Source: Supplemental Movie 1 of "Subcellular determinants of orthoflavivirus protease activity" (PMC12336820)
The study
The authors use fluorescent reporters anchored in the endoplasmic reticulum (ER) membrane to study how orthoflavivirus proteases cut substrates inside cells. Each reporter has a fluorescent protein and a nuclear localization signal, then a protease recognition motif, then a transmembrane anchor. Cutting the motif is designed to free the fluorescent part from the ER so that it can enter the nucleus.

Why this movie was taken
It is a control for comparing two reporters in one cell. Live human U2OS cells co-express GFP-QR|T (green) and mCherry-QR|T (red), which carry the same recognition motif, and are infected with dengue virus (MOI 10). Small panels at left appear to be the single channels, green above and red below; the large panel is the merge, where overlap looks yellow. Imaged every 20 min for 20 h; the clock (h:min) reads 4:00 to 24:00 after infection. No scale bar is visible in the frames supplied.

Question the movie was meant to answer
Where are the green and red signals over the course of infection, and do the two fluorescent proteins behave alike or differently in timing?

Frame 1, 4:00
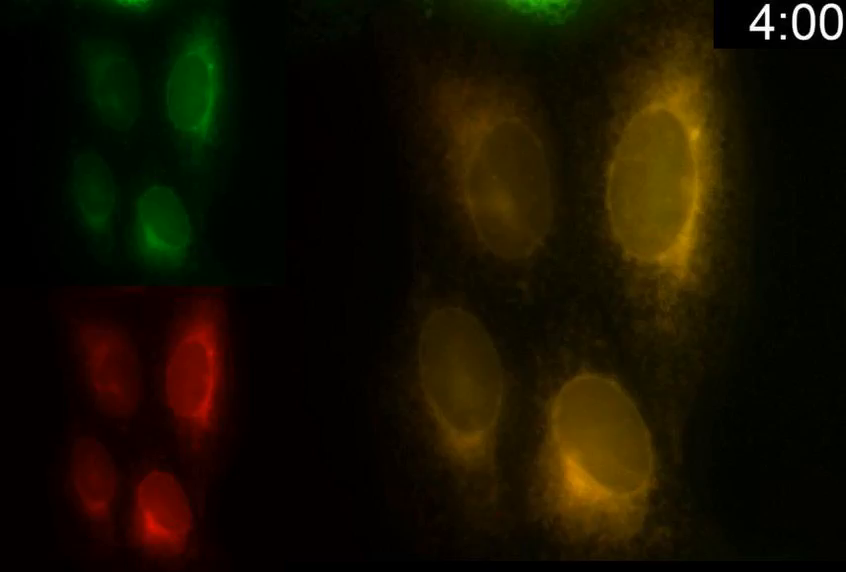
These human U2OS cells make two reporters, GFP-QR|T and mCherry-QR|T, each tethered to the ER membrane with its fluorescent protein and nuclear localization signal presumably facing the cytosol. Dengue virus translates its genome at the ER into one polyprotein, and its NS2B-NS3 protease, itself held on that membrane, cuts the cytosolic junctions. QR|T matches the dengue NS4A/2K junction, as known from other work. Cutting it should free the fluorescent part for import through nuclear pores, so nuclear gain reports protease activity. With the same motif on both reporters, any difference in timing should come from the fluorescent proteins or their expression, not from site preference.

At 4 h, both reporters still mark the ER in four cells, concentrating beside the nucleus and tracing the nuclear envelope, which is continuous with the ER. The two signals largely overlap, though the most strongly expressing nuclei lean slightly toward GFP. Expression varies between cells, and a partly visible neighbour appears to carry mostly GFP. The nuclei are not empty: their diffuse signal could be out-of-focus ER above and below them or some reporter already free. Little viral protease is expected this early, so this frame is best read as a baseline and cannot show cleavage by itself.

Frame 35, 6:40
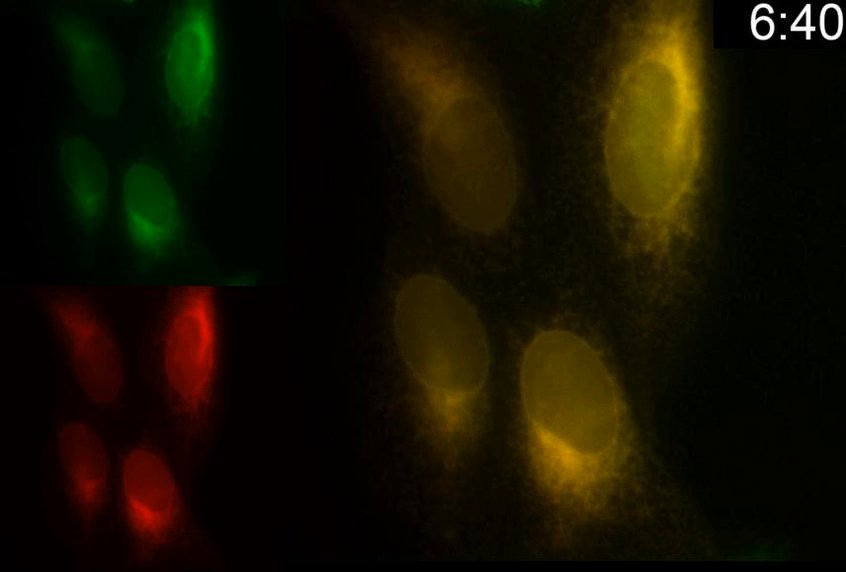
Both reporters are still held mainly on the ER, with no sign yet that dengue protease is releasing them in bulk. In all four cells the perinuclear ER and nuclear rim stay labelled, and no nucleus gains signal at the ER's expense. Probably too little NS2B-NS3 has been made from incoming and early-replicating genomes, although low-level cleavage would be hard to see.

The cells are moving and reshaping their ER. In the cell with the dimmest nucleus, a patch overlying the nucleus disappears by about 5:40 as ER gathers and extends to one side, leaving a faint, even nuclear signal. That supports overlying ER as part of the earlier nuclear signal; the rest could be out-of-focus ER or some free reporter.

GFP and mCherry keep the same distribution. The brightest cell shifts modestly toward GFP in both ER and nucleus, which fits changing expression, maturation or bleaching better than selective cleavage of GFP-QR|T.

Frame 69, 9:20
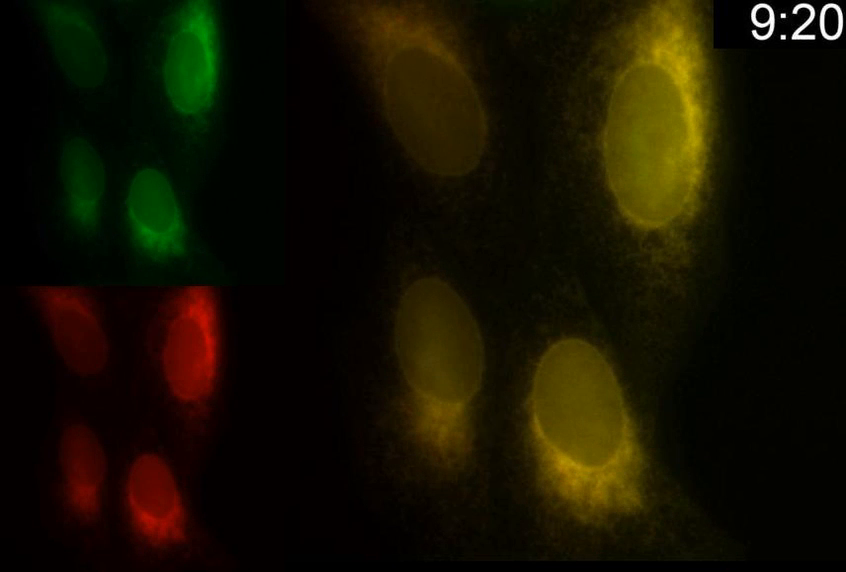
Dengue protease still has not released the reporters in bulk: all four cells keep labelled perinuclear ER and a visible nuclear rim. The two lower nuclei gain a little, about 10% in mCherry and 20% in GFP, without their ER emptying. That could be the first freed protein, since a related ER-anchored reporter began entering nuclei at about 8 h in the same cell type (PMC9640912), but overlying ER or rising expression would look the same. In the most strongly expressing cell, the dense ER along one side of the nucleus loosens and the nuclear signal becomes slightly dimmer and more even, while the ER stays clearly brighter; ER moving off the nucleus explains this better than import. In the lower cell with the brighter nucleus, the compact ER cap spreads gradually around the nuclear pole into a looser network, probably ordinary ER remodelling as the cell shifts; viral membrane rearrangement cannot be told from it here.

The balance drifts further toward GFP, most clearly in the brighter cells, and it does so in ER and nucleus together. Preferential cleavage of GFP-QR|T should enrich GFP in the nucleus relative to the ER, so differing synthesis, turnover or bleaching of the two proteins is likelier.

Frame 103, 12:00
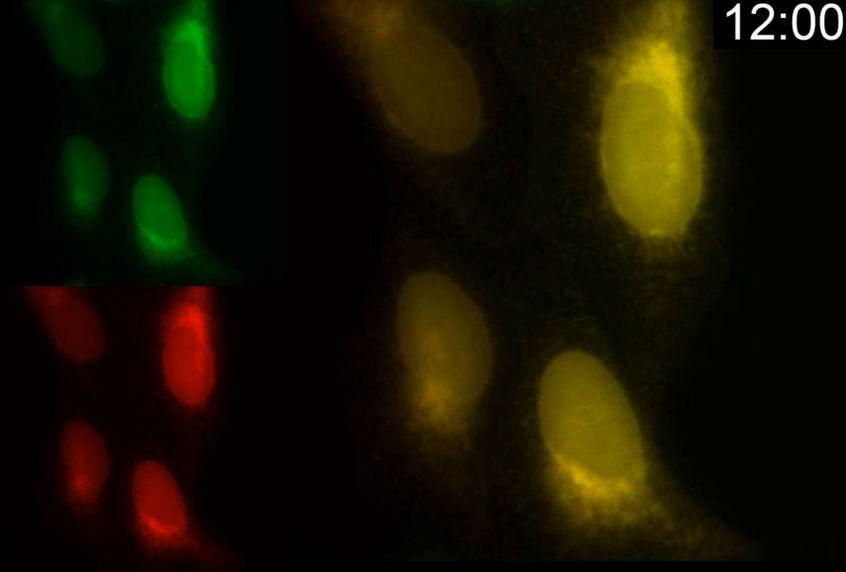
Dengue protease is probably starting to release both reporters. In the lower cell with the brighter nucleus, the nucleus brightens steadily from about 10:00, by roughly a third at 12:00, while the perinuclear ER stays labelled but shrinks to a narrower cap; the nuclear rim, clear at 9:20, hardly stands out from the interior. That is what import of freed fluorescent protein would produce once enough NS2B-NS3 has accumulated. Release is at most partial, and slight defocus could also soften the rim.

The most strongly expressing cell's nucleus gains over 40%, although its ER leaves the flank, gathers at one pole and partly overlies the nucleus. Its perinuclear ER brightens too until about 11:40, so cleavage is not yet outpacing supply; gathering membrane or new reporter could feed it, and in earlier work infected cells gained perinuclear ER signal (PMC9640912). The lower neighbour gains about a fifth while its ER slides over the nucleus, and the dimmest nucleus gains less, perhaps reflecting later infection.

GFP and mCherry rise together in the brightening nuclei, with no clear lead by either, as expected if the shared motif sets when cleavage occurs.

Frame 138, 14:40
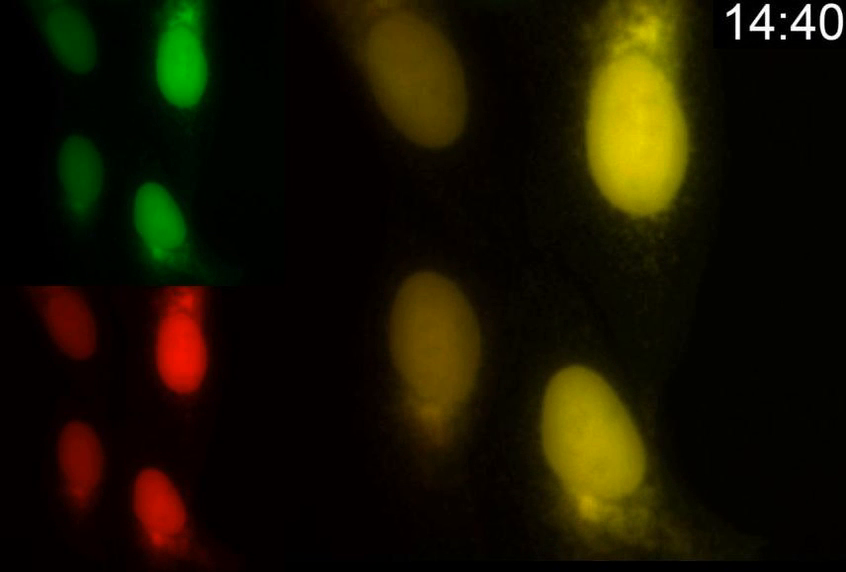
Dengue protease is now very probably cutting both reporters in bulk, and the freed fluorescent proteins are building up in all four nuclei. In the most strongly expressing cell, the nuclear rim and the overlying ER strands fade into an evenly filled nucleus by about 13:20. That nucleus keeps brightening to 14:40, becoming brighter than the remaining ER at its pole. This opposite change in nucleus and ER supports release and import over ER simply sliding across the nucleus.

The lower cell with the brighter nucleus follows the same course, its ER cap shrinking to a small patch. The two dimmer cells respond in proportion: the dimmest nucleus gains about half, as much as the brightest, as its ER fades by about a third, and the lower dim nucleus gains about a third while its ER patch becomes more compact without clearly dimming. The dimmest nucleus therefore started later but is not unresponsive. The ER that remains labelled probably holds uncut or newly made reporter.

GFP and mCherry enter the nuclei together. In the two lower cells GFP runs slightly ahead, by half an hour or so of its rise, but GFP has also gained on mCherry in their ER since 4:00, so a drift in the two protein pools explains this at least as well as faster cleavage or import of GFP.

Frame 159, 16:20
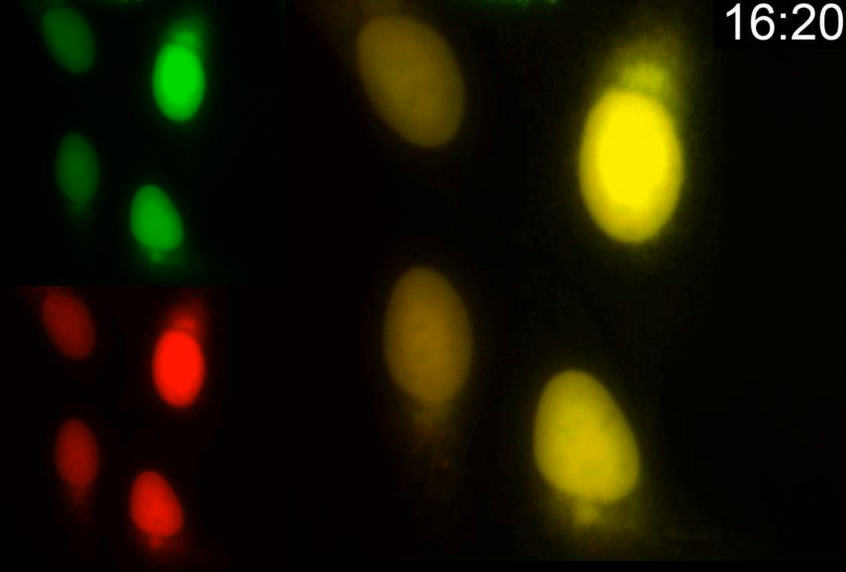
Dengue protease is now depleting the ER pool of both reporters, and all four nuclei are still importing freed protein. In the most strongly expressing cell, the nucleus keeps brightening until its centre reaches the display ceiling around 16:00, while the polar ER shrinks to a dim cap and the ER below the nucleus fades. This continues the opposite trend seen at 14:40, and the nuclear borders stay as sharp as before, so blur does not account for the ER loss.

The other three nuclei also gain, by roughly 15 to 25%, as their remaining ER dwindles to a small patch or faint tail. The dimmest nucleus at first release gains most, in keeping with its later start. Cleavage therefore still supplies nuclear protein faster than turnover and bleaching remove it.

GFP and mCherry still share the same nuclear destination and nearly the same timing. The brightest cell's residual ER leans toward GFP, perhaps from uncut or newly made reporter, but the glow of its very bright nucleus contributes there and saturation prevents a ratio comparison.

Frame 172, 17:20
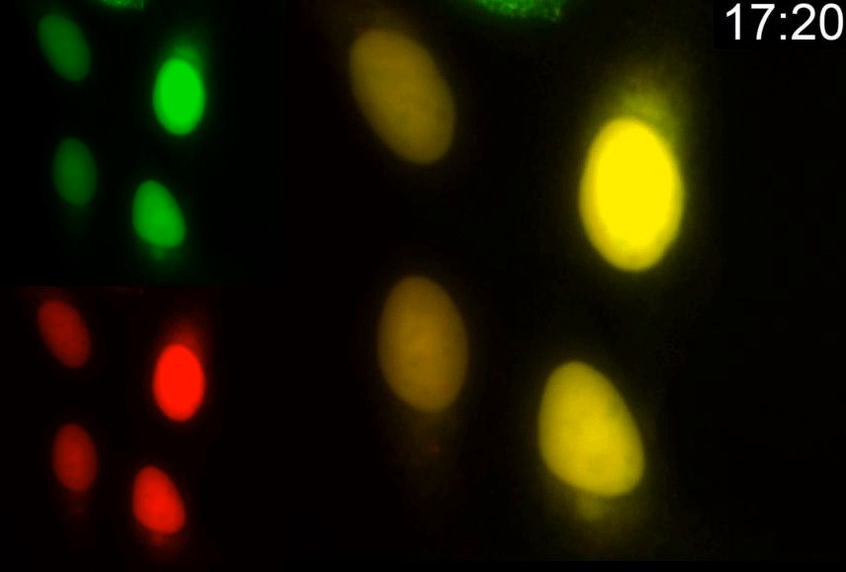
Dengue protease is close to exhausting the ER pool of both reporters, yet freed protein is still accumulating. The most strongly expressing nucleus brightens outward, its saturated zone growing to more than half of the nucleus, while the polar ER cap thins to a haze. Focus does not worsen, so that ER loss is more likely real depletion than blur. The dimmest nucleus at first release still gains about 14%, the lower bright one about 8%, and the lower dim one about 5%, which is therefore nearing its plateau, as their last ER tails and patches fade. The nuclei keep sharp borders with little cytosolic signal, so their envelopes and transport still hold the freed proteins inside, although dengue protease is known to cleave some nuclear pore proteins (PMC7354628).

GFP and mCherry remain together in the nuclei. A slight GFP lean persists in the haze at the brightest cell's pole, but that haze is a small remnant mixed with nuclear glow. The neighbour entering at the edge shows an irregular, mostly GFP ER fringe; with its nucleus out of view, its cleavage cannot be judged.

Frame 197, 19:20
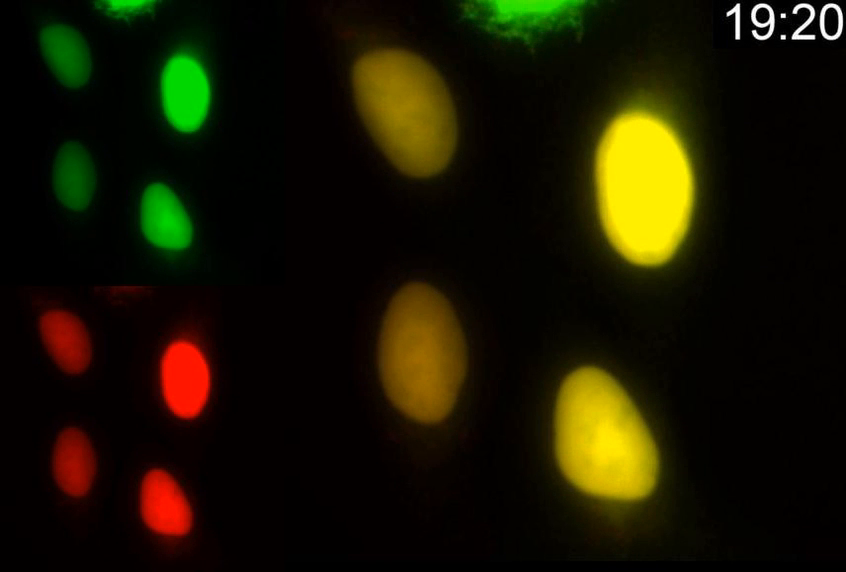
Dengue protease has now cleared almost all visible reporter from the ER of the four tracked cells, and nuclear accumulation is ending. The polar ER cap of the most strongly expressing cell fades gradually until only a faint fringe is left at 19:20, and the small patch below the lower bright nucleus disappears into its halo. The cells finish at different times: the lower dim nucleus hardly gains after 17:20, whereas the nucleus that started latest gains almost a fifth and the lower bright one about a tenth before levelling near 19:20. The brightest cell's saturated zone extends further, to about 70% of the nucleus. Small dark patches persist inside the unsaturated nuclei, perhaps nucleoli or compact chromatin that exclude some of the freed protein.

The neighbour moving into view shows a lacy ER network by 18:20, and from about 18:40 a solid, GFP-saturated core enters behind it. That core could be its nucleus filled with freed GFP or dense perinuclear ER; saturation and the field edge prevent a decision. Its persistent ER label argues against imaging loss alone emptying the other cells' ER, and may mean little active protease or expression that outpaces cleavage.

GFP and mCherry finish leaving the ER together, with no clear lag, and the brightest cell's small GFP-leaning remnant has nearly gone.

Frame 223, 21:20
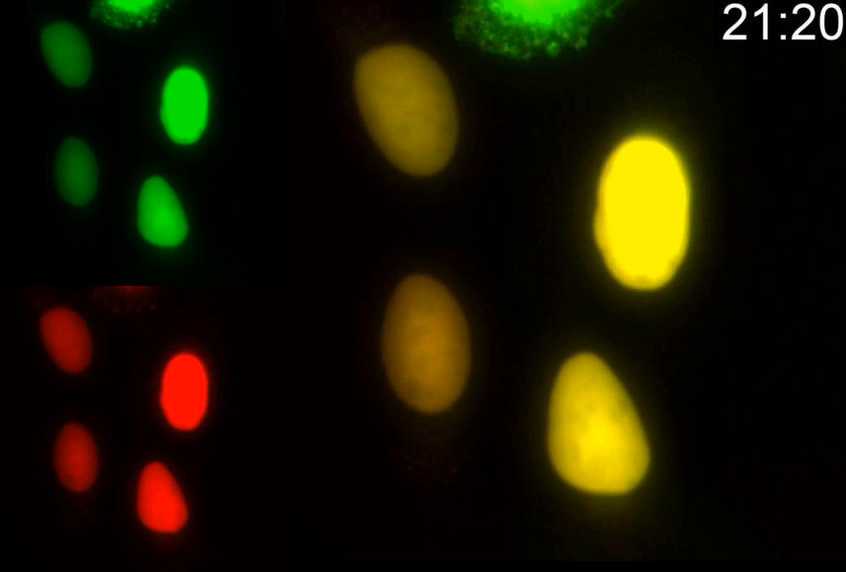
Dengue protease has little visible ER reporter left to cut in the four tracked cells, so this is the plateau. The three dimmer nuclei keep both proteins within about 5% of their 19:20 brightness, without visible leakage into the cytosol, as the cells shift and the nuclei change shape slightly. Import and loss are now balanced or both slow. Further import cannot be judged in the brightest nucleus, which is saturated. The dark patches in the nuclei persist unchanged, as nucleoli or dense chromatin excluding freed protein would.

The neighbour's ER is still labelled: its edge remains a network around the GFP-saturated core, and a few bright rounded bodies stand out in it at 21:20. Dilated or fragmenting ER from infection or stress could look like this, but so could a small focus change, and a single image cannot show that it lasts.

GFP and mCherry stay together in the nuclei. Very faint specks, mostly mCherry, lie below the lower dim nucleus, possibly lysosomal remnants, since mCherry survives lysosomal acid and proteolysis better than GFP; they do not indicate different cleavage.

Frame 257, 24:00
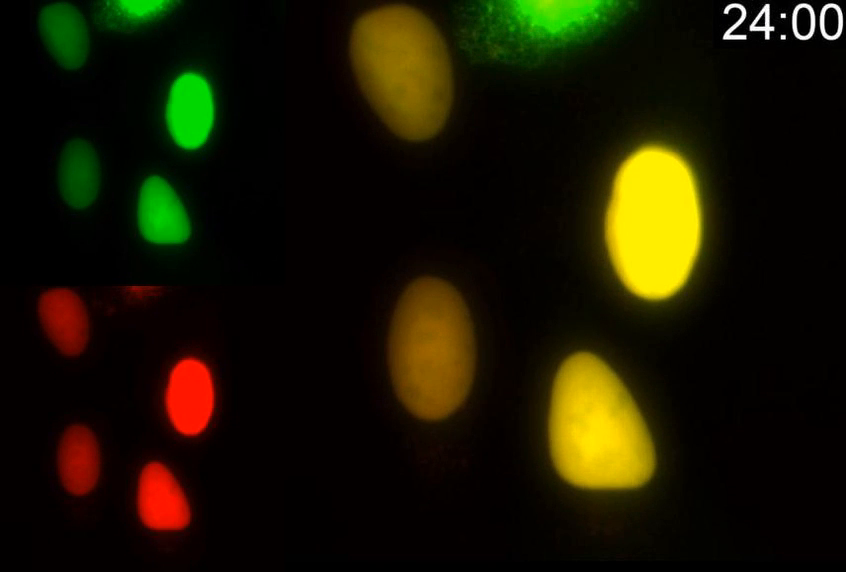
The four tracked cells stay at the end state of reporter cleavage: almost no visible ER pool remains, and both freed proteins stay inside intact-looking nuclei. The two dim nuclei and the lower bright one, whose centre now touches the mCherry display ceiling, stay within about 5% of their 21:20 level, so import, turnover and bleaching remain roughly balanced or all slow. The cells still shift, and the lower bright nucleus flattens further along its base while its dark patches, probably nucleoli or dense chromatin, stay visible. Late infection has therefore not visibly ruptured these nuclei.

The neighbour keeps a broad ER fringe that looks finer and hazier by 24:00, so ER fragmentation is unproven and softer focus could explain the change. More of its GFP-saturated core is in view, with some mCherry inside it, but the core's irregular border cannot be assigned to nucleus or dense ER, so this cell cannot test the comparison.

Across the movie, GFP and mCherry begin on the ER, move to nuclei mainly between about 10:00 and 19:20, and stay there together. Their nuclear rises agree within about half an hour to 45 min in the three measurable nuclei, with a slight GFP lead in two that parallels a whole-cell drift toward GFP. The fluorescent protein thus has little effect on release timing, supporting paired reporters for comparing different motifs.

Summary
Both reporters begin tethered to the ER membrane, where dengue's NS2B-NS3 protease also resides. Cutting their shared QR|T motif should free each fluorescent protein for nuclear import. From 4:00 to about 9:20, GFP and mCherry mark perinuclear ER and the nuclear rim in four cells while the ER moves and reshapes; by 9:20 two nuclei gain at most slightly, so any early cleavage is small. From about 10:00 nuclei brighten clearly, first in the brighter cells, and by 14:40 all four are filling, with ER fading in three. These opposite changes fit protease accumulating until it releases the reporters in bulk. A related reporter behaved similarly in the same cell type, entering nuclei from about 8 h and reaching half its maximum at about 14 h (PMC9640912). The nuclei keep gaining after 14:40: the strongest expresser saturates the display from about 16:00, the lower dim nucleus levels at about 17:20, and the others near 19:20, when almost all visible ER reporter is gone. To 24:00 the freed proteins stay in intact-looking nuclei, suggesting that supply and loss balance or are both slow.

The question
The movie answers the question clearly for location and well for timing. GFP and mCherry share the ER at 4:00 and 9:20, relocate together between about 10:00 and 19:20, and share the nuclei thereafter. In the nucleus that starts latest, both reach half their rise at about 15 h. In the two lower cells GFP is ahead by roughly 20 to 45 min (about 14 h against 14.2 to 14.5 h), but the balance drifts toward GFP before and during release in ER as well as nucleus, probably through expression, maturation or bleaching. The brightest nucleus saturates, so its half-time is unreliable. By contrast, in the companion movie GFP-RR|S precedes mCherry-QR|T by roughly 3 to 4 h in both cells, so this readout can reveal a real difference; the fluorescent proteins contribute little to such a gap. Small differences in rate could still be missed in four cells. Without an uninfected or protease-dead control here, dengue cleavage is inferred from the reporter design, although a related reporter did not enter nuclei in mock-infected cells (PMC9640912).

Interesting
First, as release proceeds (12:00 to 16:20), the remaining labelled ER gathers at one nuclear pole in the brighter cells and clears there last; in the strongest expresser this ER first brightens, until about 11:40. This could be a thicker ER store, virus-expanded membrane or continued synthesis; confidence is moderate in the pattern, low in the cause. Imaging NS3, double-stranded RNA and an uncleavable ER marker would separate these.

Second, the lower bright nucleus changes from an oval to a flat-based shape from about 18:00, most clearly by 24:00, while stable dark patches mark its interior. Pressure from cytoskeleton or swollen membranes could flatten it, while nucleoli or compact chromatin could exclude freed protein. The shape change is fairly certain, a viral cause is not. DNA, lamin and nucleolar markers in infected and mock cells would test this.

Third, a mostly GFP neighbour keeps a lacy ER fringe after 18:20 around a saturated core that may be its nucleus or dense ER. It may lack active protease, outpace cleavage, or be stressed. Confidence is low because the core cannot be resolved; wider fields, lower exposure, NS3 staining and a death marker would help.

